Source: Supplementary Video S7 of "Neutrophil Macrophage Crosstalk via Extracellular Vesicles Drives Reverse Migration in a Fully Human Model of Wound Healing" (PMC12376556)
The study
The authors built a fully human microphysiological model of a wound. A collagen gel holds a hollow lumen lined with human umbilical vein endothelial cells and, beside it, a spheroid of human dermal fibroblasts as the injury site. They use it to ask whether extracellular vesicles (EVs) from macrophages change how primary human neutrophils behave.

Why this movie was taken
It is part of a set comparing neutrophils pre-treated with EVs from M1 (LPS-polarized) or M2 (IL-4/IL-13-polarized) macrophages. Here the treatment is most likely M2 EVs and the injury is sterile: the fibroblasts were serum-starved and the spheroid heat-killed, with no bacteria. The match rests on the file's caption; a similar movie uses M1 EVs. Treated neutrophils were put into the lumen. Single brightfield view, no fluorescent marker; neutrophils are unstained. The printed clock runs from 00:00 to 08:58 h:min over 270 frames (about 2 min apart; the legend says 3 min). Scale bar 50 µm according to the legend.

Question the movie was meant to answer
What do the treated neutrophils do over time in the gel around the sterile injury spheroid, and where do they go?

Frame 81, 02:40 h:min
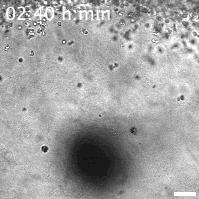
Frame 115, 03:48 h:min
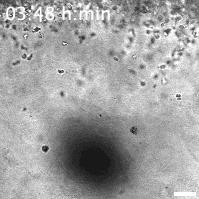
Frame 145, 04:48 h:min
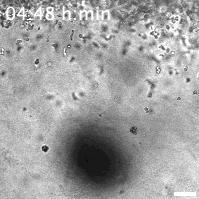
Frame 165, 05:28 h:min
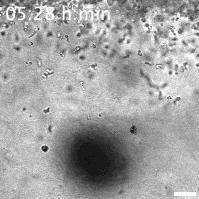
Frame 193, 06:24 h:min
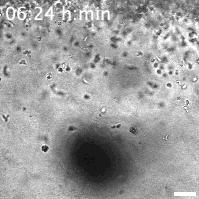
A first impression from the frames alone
The loose neutrophil group and the branched strand form at a fixed speck, which is no longer resolved afterwards. Seen: a small speck holds one place from 00:00 to about 03:50. By 04:04 several neutrophils gather and stretch at that position. Cells are still on or within about 20-30 µm of it in the sampled frames through 05:22, and the branched strand at 05:28 passes close by. In later sampled frames I cannot pick out the speck separately from cells. The notes treated the group as having no visible target. Inference: it could be a very small cluster nucleated by debris, possibly with uptake or displacement of the speck, small enough for a neutrophil to engulf, unlike the larger fixed bodies that persist. Established: neutrophils can swarm around dead cells or particles and can take up small ones. Chance crowding and the speck being hidden by cells or defocus remain open.

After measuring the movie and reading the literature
Neutrophils linger about 90 minutes at a speck
In one movie, neutrophils crossing a gel lingered for about an hour and a half around one tiny fixed speck and then moved apart, and the speck was still in place afterwards, so it was not swallowed or carried off.

What cannot be shown comes first. This is one event in one unlabelled movie, so nothing here tests whether the speck caused the group. Near it, cells did not move more slowly, their inward drift was only weakly unusual (3-8% of random sites match it), and a group at least as large and as long formed on the other flank with no evident speck.

What is seen: neutrophils leaving a vessel mimic cross collagen toward a heat-killed fibroblast spheroid. A fixed speck, about 7 µm across, sat in empty gel until frames 117-118, when several neutrophils arrived. Over the next 47 frames, about 95 minutes on the printed clock, at least one cell lay within 20 µm of it in 43 of 47 frames, at least two in 29, at least three in 7; the median within 30 µm was three. Around frames 164-167 the cells drew out into the branched strand and came apart. Occupancy of a ring around the speck was about 3.5 times that of the gel just outside, and under 1% of other points ever matched its excess, although the field holds only some 39 independent patches.

The claimed loss of the speck is wrong. It stands bare in frames 176-187, 208-212 and 222-224, in the same place to within a pixel after drift. Its contrast is slightly lower than before and its integrated signal about 30% lower, so a small loss of material is not excluded.

Do neutrophils linger at fixed specks generally here? Across six fixed bodies the mean excess is above random (p 0.0008 to 0.02, by threshold), but without the speck in question this weakens to 0.03-0.11. One body (L) drew almost nothing; another (R) held one cell for about 40 frames, which then left and moved to the group. The one comparable movie, with M1 EVs, shows passing contacts and no lasting group. I therefore put lingering at a target at about 50% and chance or self-organised crowding at about 42%.

The source paper's text passages, Figures 3, 4, 5 and 7 and supplement text do not report such groups. Transient neutrophil clusters that form, dissolve and re-form are known from zebrafish wounds (PMC8298094). What remains new is a single possible human-gel example around a speck that outlasts the group. It deserves a low score.

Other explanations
1. Chance crowding or self-organised grouping that happened to include the speck (about 42%). For: the speck-free group at (59,66) is at least as large and long; the event was picked after viewing; few independent patches; five-body test without P is not robust. Against: P's excess is reached by under 1% of points; R kept a cell for 40 frames in almost empty gel (surround about 0.01).
2. Gel defect or easier path holding cells there (about 6%). Later visits at frames 188-204 and 226-268 fit this and a target equally; untested.
3. Whole uptake or displacement of the speck (under 2%): contradicted by checks. Partial loss is not excluded.
Why the first reader lost the speck: cells cover it in many frames and the sampled stills missed the bare intervals.

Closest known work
Nearest, opened in passages: PMC8298094, zebrafish tailfin wounds. Short-lived neutrophil clusters (stable under 1 h) form and dissipate repeatedly in 14% of larvae; persistent swarms last about 2.2 h and begin at a pioneer neutrophil. Same: transient group that dissolves and re-forms. Differs: in vivo, dying neutrophil at the centre. Left as new: only a single human 3D-gel example, with a pre-existing micro-speck that outlasts the group.
PMC7372224 (opened, passages): neutrophils slow abruptly on contact with necrotic tissue or clustering neutrophils; no such slowing was measured here.
PMC9576560 (opened, passages): swarms against targets too large for one neutrophil, 100 µm clusters; the speck here is about 7 µm.
PMC10777075 and PMC8648768: not opened, search openings only.

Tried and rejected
Whole uptake or displacement: rejected. Global event or splice at dispersal: frame differences 11.0-12.4 and brightness flat. Slowing near the speck: not found. Inward convergence: weak. Baseline-corrected test of all six fixed bodies: significant with P, not robust without it. Whole-movie occupancy ratio: P 1.56 against null 95th percentile 1.44, R 1.88, T 1.83, L 1.64, S 4.80, all open to texture and halo bias, not used. Longest run of occupancy: P 58 frames, within the null (95th percentile 93), dominated by crowded gel. Matched-surround null in S6: 1.3% of samples reach 0.598, but it includes stationary objects. Earlier phrase 'three to five cells' withdrawn: counts are lower. M1 versus M2 difference: not testable, one movie each. Thin processes from the cell on R: outside this claim.

